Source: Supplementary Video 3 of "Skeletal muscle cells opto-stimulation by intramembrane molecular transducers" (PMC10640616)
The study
The authors load C2C12 mouse skeletal muscle cells with Ziapin2, a light-sensitive azobenzene molecule that sits in the plasma membrane and changes shape when illuminated. They film the cells under pulsed light at several frequencies and test whether and how the cells move, also comparing light with electrical stimulation.

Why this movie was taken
It is one of three recordings of myotubes (multinucleated fused muscle cells) at different light-pulse frequencies; this one is 2 Hz. Cells were grown on PDMS printed with fibronectin lines and matured for about ten days, then given 25 µM Ziapin2. Single greyscale transmitted-light view, no fluorescent marker, 20x objective, room temperature. By the general protocol, stimulation is a 30 s train of 470 nm pulses (100 ms each at 2 Hz, 42 mW/mm²), starting 20 s into the recording, which continues several seconds after it ends; whether this file is trimmed is not stated. Frame interval not given; no clock; many frames are repeats. Scale bar 100 µm.

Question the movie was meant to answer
Do myotubes move during 2 Hz light pulses, and if so, which ones, when, and how regularly?

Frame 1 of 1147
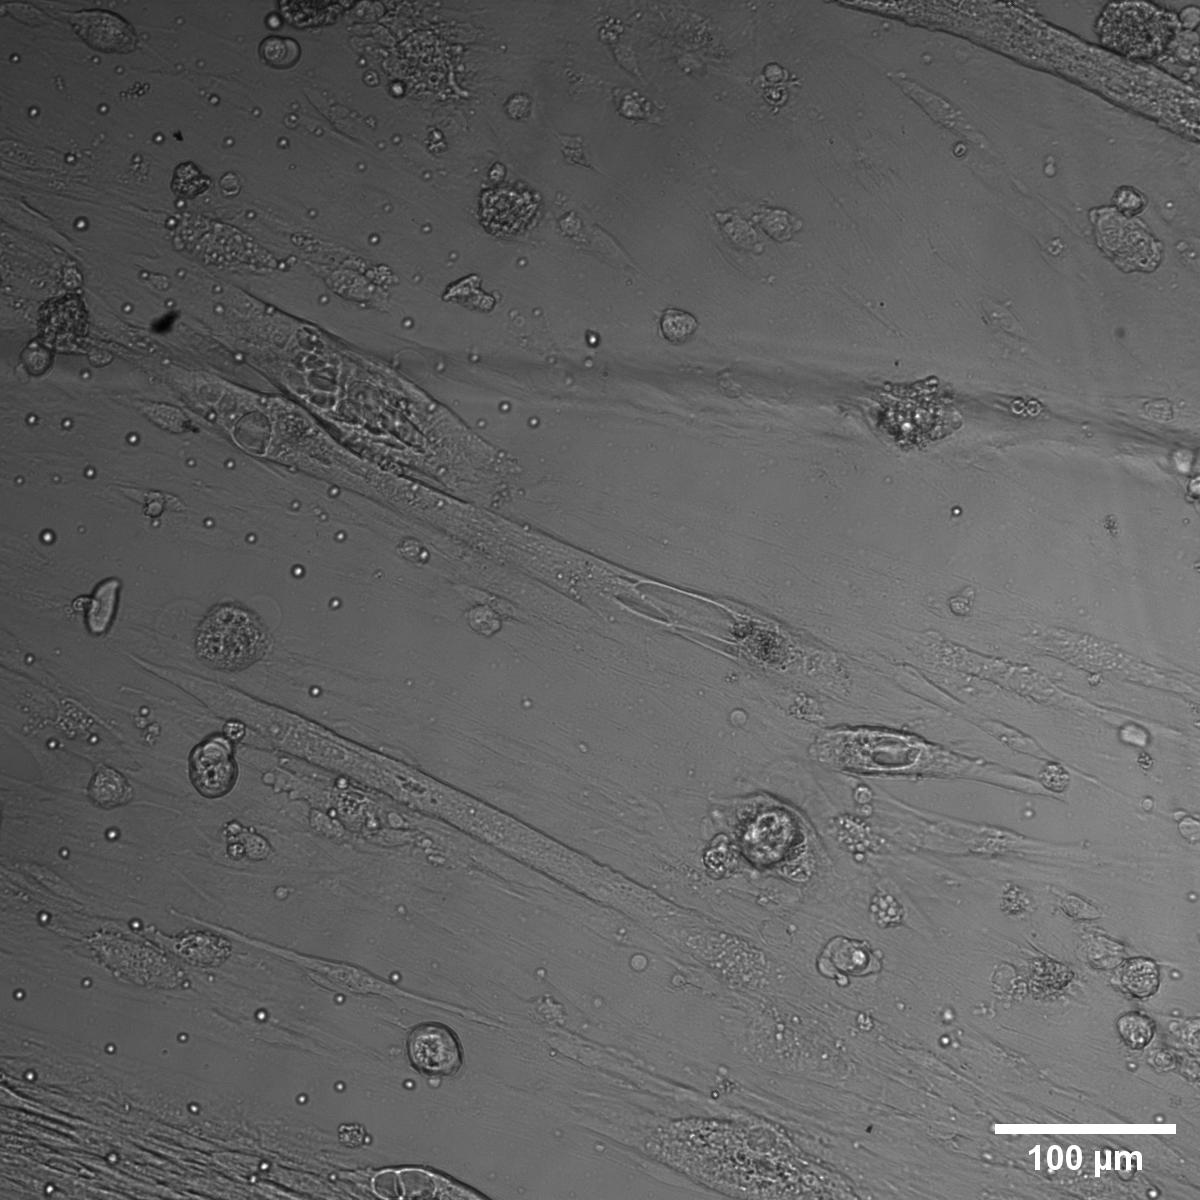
These are C2C12 myotubes, syncytia made by myoblast fusion. The two central ones are roughly 400 µm long and lie nearly parallel, consistent with guidance by the printed fibronectin lines. A thicker myotube crosses the far corner, and thin single cells and rounded, granular, probably dying cells lie between them. The upper central myotube and the broad cell beside it hold large clear vacuoles, possibly a sign of stress, and its far end splits into strands around a gap.

In skeletal muscle, depolarization drives the voltage sensor Cav1.1 to open ryanodine receptors. Calcium leaves the sarcoplasmic reticulum, binds troponin and lets myosin pull on actin; SERCA then pumps calcium back and the cell relaxes. In other cells, Ziapin2 thins the membrane in the dark. Light relaxes that thinning, lowering capacitance and causing a brief hyperpolarization, then a depolarization that can trigger firing. The experiment asks whether 100 ms pulses can start this chain, and whether myotubes can twitch and relax every 500 ms.

The myotubes are probably at rest in the pre-light baseline, if the file is untrimmed. Their edges are smooth and they show no obvious local contraction, but one frame cannot exclude spontaneous twitching. Sarcomere striations are not resolved, so contractile maturity remains unknown.

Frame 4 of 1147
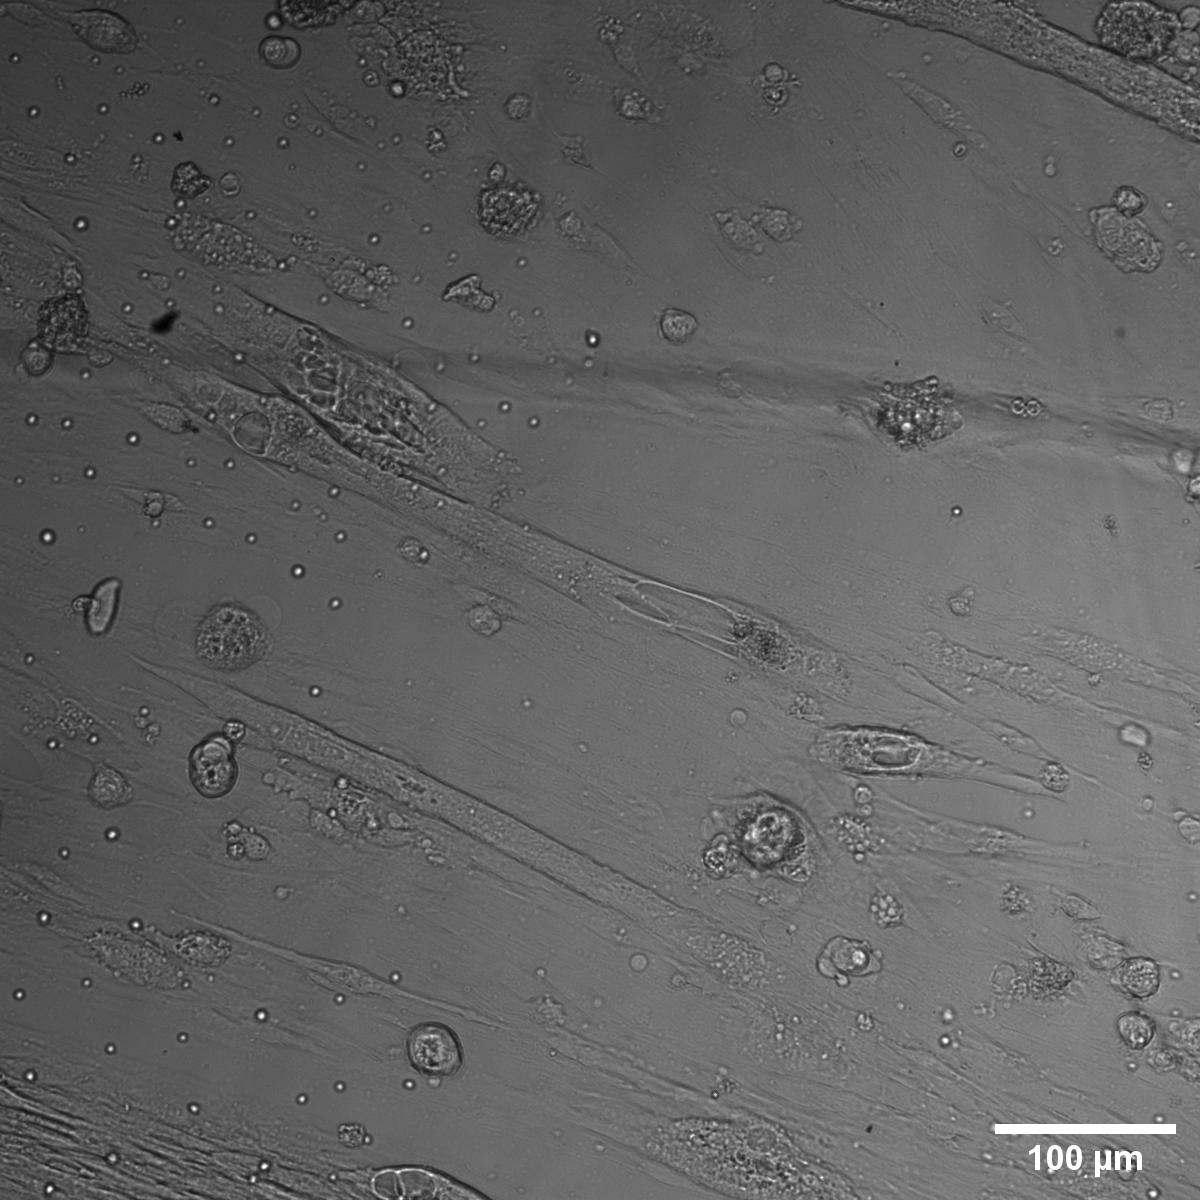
The myotubes stay still over these three frames. The two long central cells keep their outlines, and neither their vacuoles nor the far-end strands around the gap are pulled along the cell axis, as they would be if sarcomeres shortened. The short spindle-shaped cell beyond the upper myotube and the thick corner myotube also hold their positions, so no spontaneous twitch is visible here.

This fits resting muscle, in which calcium is probably held in the sarcoplasmic reticulum and few myosin heads are cycling on actin, though neither is measured. The interval is very short and may include repeated frames, so it cannot rule out infrequent spontaneous contractions, nor does it show whether these cells can contract at all. The rounded cells between the myotubes are equally still, so they can serve as a reference: a later twitch should displace one myotube and whatever is attached to it, while a stage or focus shift would affect all cells together.

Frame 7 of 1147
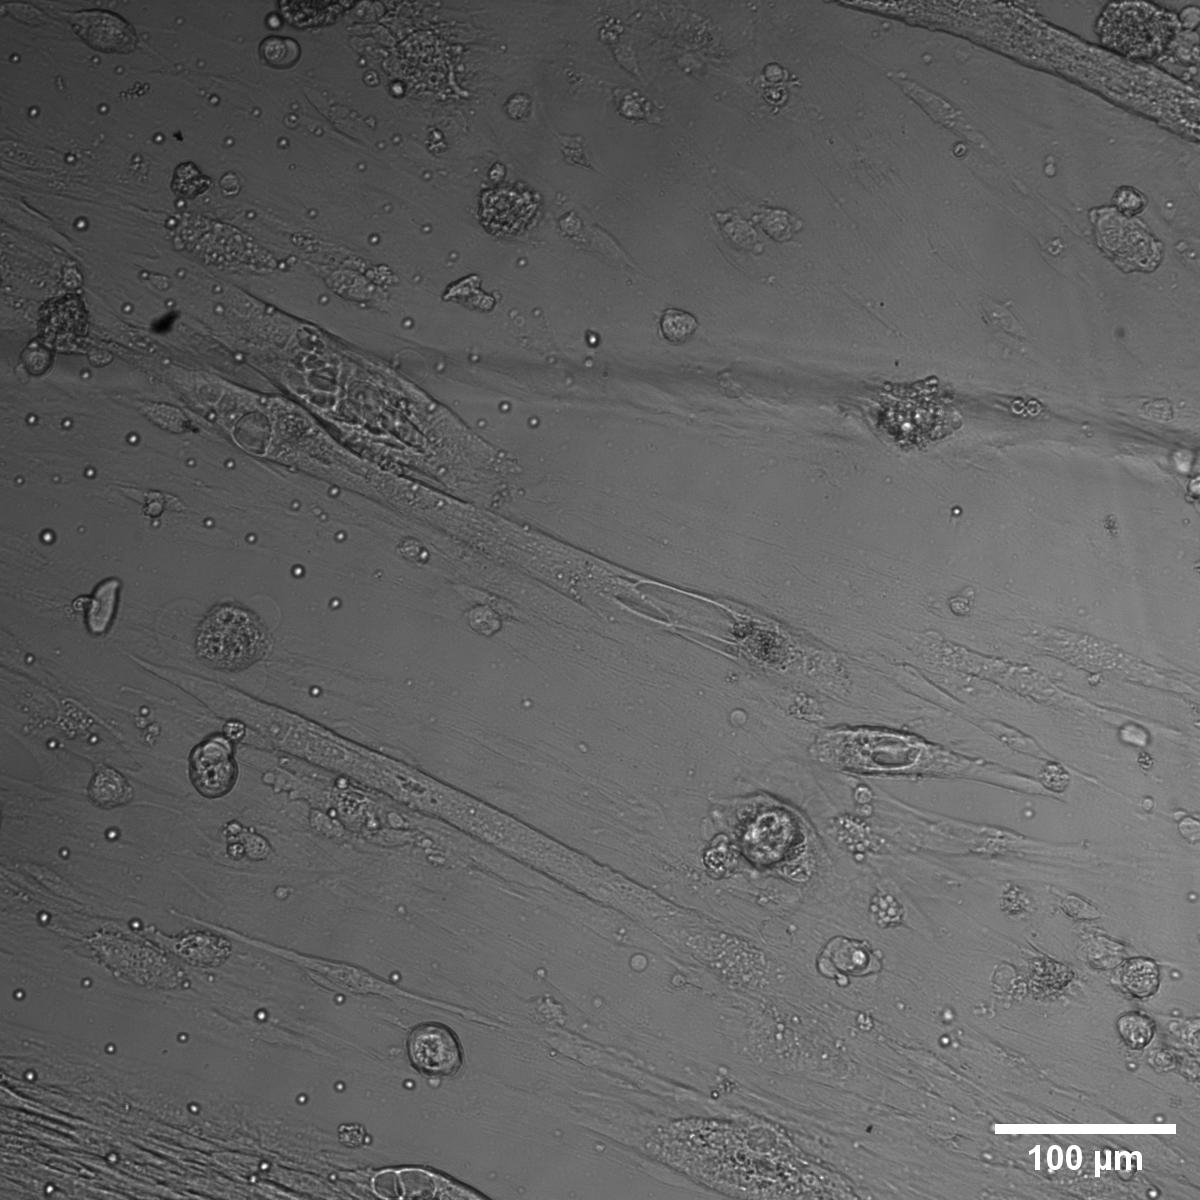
The myotubes remain mechanically quiet. The upper central myotube keeps its far-end strands and dark granular tip in place, and the short spindle-shaped cell beyond it shows no shortening of its body or pull on its tapered tail, where a small rounded cell sits and would probably be carried along by a contraction. The lower central myotube also holds its outline. Overall brightness is steady, so there is no sign of a light pulse.

This extends the resting baseline slightly but adds little, since so few frames, some perhaps repeats, could easily fall between spontaneous twitches. Without a calcium signal, stillness cannot separate cells that are unstimulated from cells that are excited but unable to generate visible force.

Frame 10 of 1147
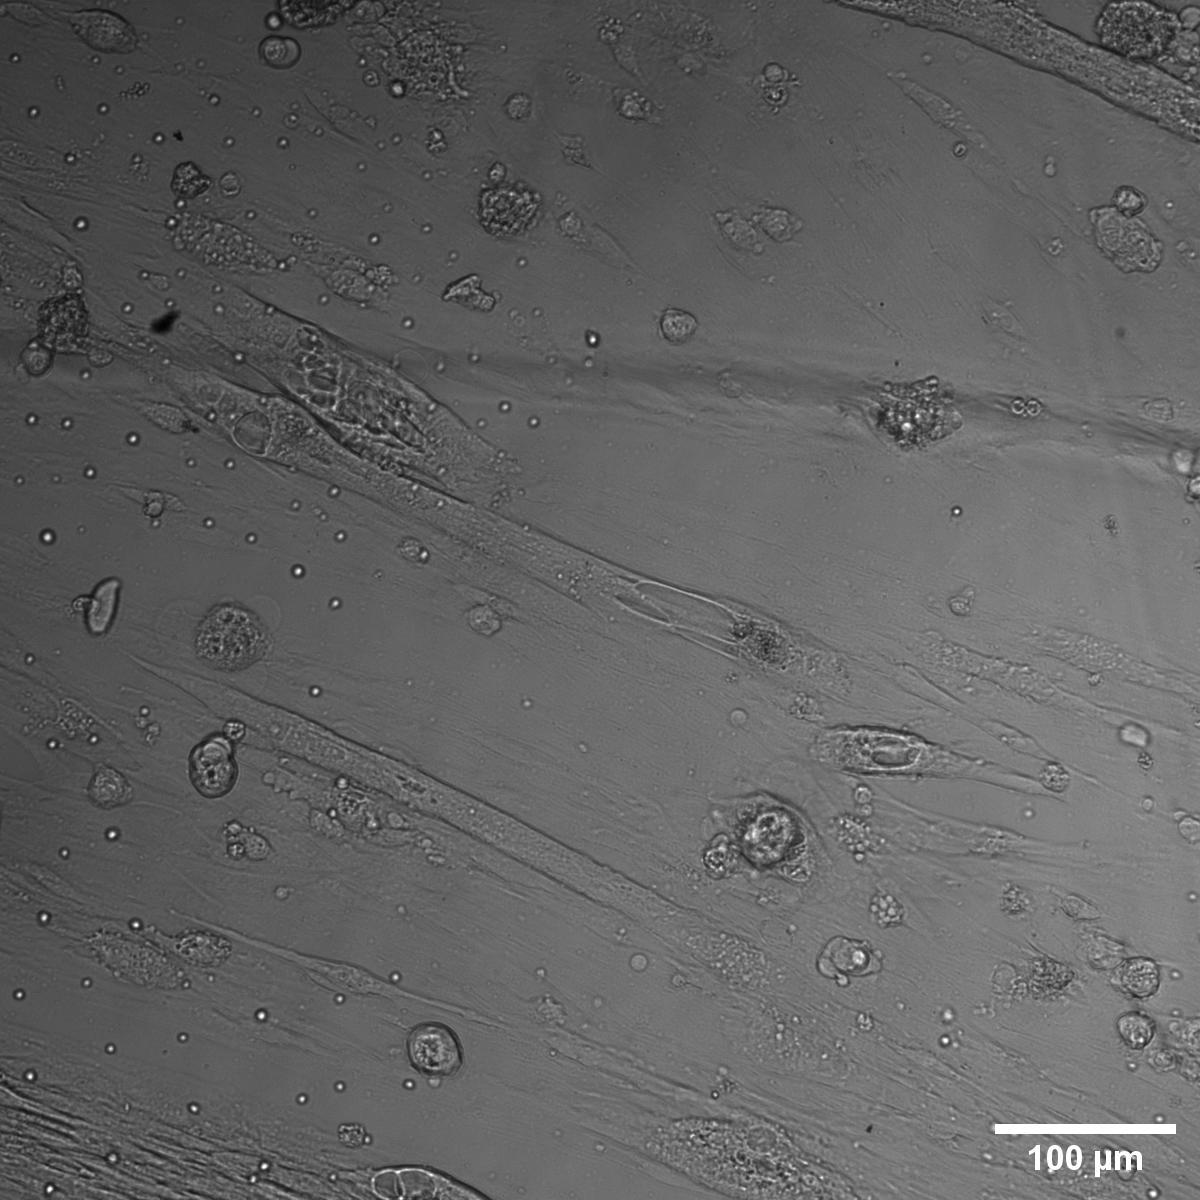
The myotubes still show no contraction. The short spindle-shaped cell, the small rounded cell at its tail and the granular far end of the upper myotube all keep their spacing, and the lower central myotube and thick corner myotube hold their outlines. Any shortening in these cells, if present, is too small to see here. Overall brightness is again steady, with no sign of a light pulse.

The vacuoles in the upper myotube and the spindle-shaped cell also keep their size and shape, so there is no visible sign of rapid swelling or membrane failure over this short stretch. This is still consistent with resting muscle before the light train, but a few near-identical images add little evidence against rare spontaneous twitches.

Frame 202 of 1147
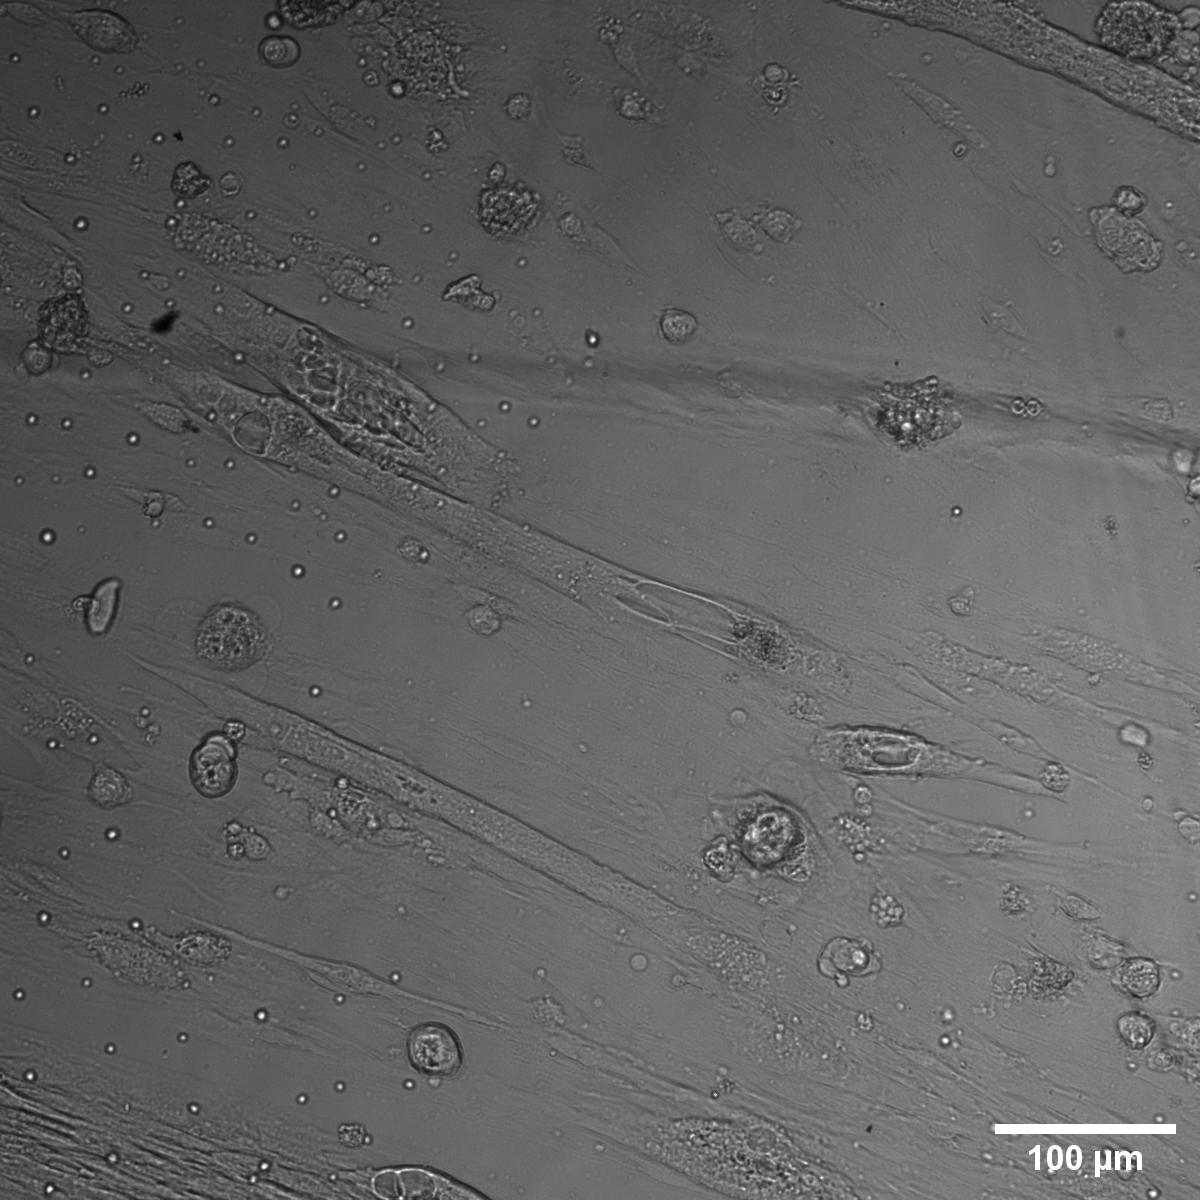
The myotubes stay mechanically quiet over about 190 frames. No point along either central myotube, or in the broad vacuolated cell beside the upper one, moves by more than about 0.1 µm in any sampled frame, and there is no shortening or recoil. These muscle cells are therefore not beating spontaneously. If the file is untrimmed, this still falls within the 20 s before the light, so the stillness reflects rest and not a failed response to Ziapin2.

The rounded cells do change. The one beside the lower myotube pushes the flank of its upper lobe outward, and the small cell beside the large granular one replaces its lower bulge with a broader one. This is probably blebbing, in which membrane lifts off the actin cortex and cell pressure pushes it out, common in stressed or dying cells. Because it is under way with no pulse in sight, pulsed light cannot be its trigger here; Ziapin2 loading or handling could be. The myotubes' vacuoles and borders give no sign of swelling or detachment.

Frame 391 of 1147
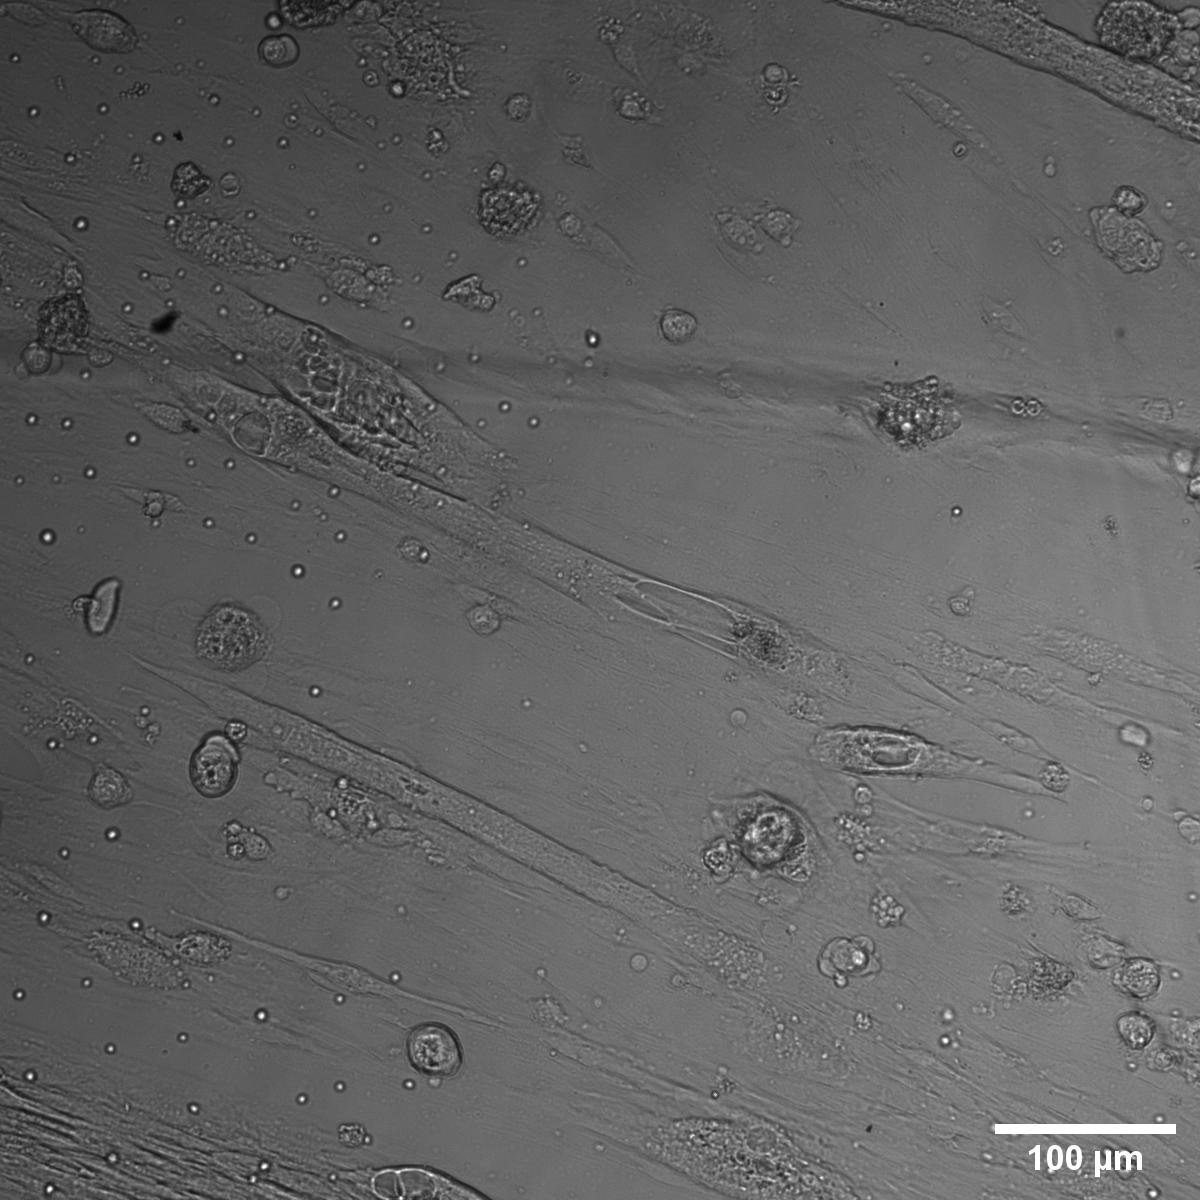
The muscle cells have just begun to contract. They rest until about frame 383, when the background brightens faintly and abruptly: the first light pulse leaking into the image. The lower central myotube is moving by frame 387 and the broad vacuolated cell beside the upper one by frame 389, roughly 0.1 to 0.3 s after light onset. By frame 391 the near part of the lower myotube has slid about 2 µm toward its middle and its far part about 1.3 µm back the other way; the broad cell's two ends have closed in by about 2 and 3 µm. Convergence from both ends means active shortening, as expected if calcium release has let myosin pull on actin, although neither voltage nor calcium is reported. The upper myotube shifts about 1 µm sideways toward the broad cell with little shortening of its own, so it is probably being dragged.

The thick corner myotube does not twitch; it only creeps along its own axis, by roughly half a micrometre since the first frame. The spindle-shaped cell hardly moves. A whole-field shift would have carried all of them. The rounded cells beside the lower myotube and beyond its far end have kept blebbing since before the pulse.

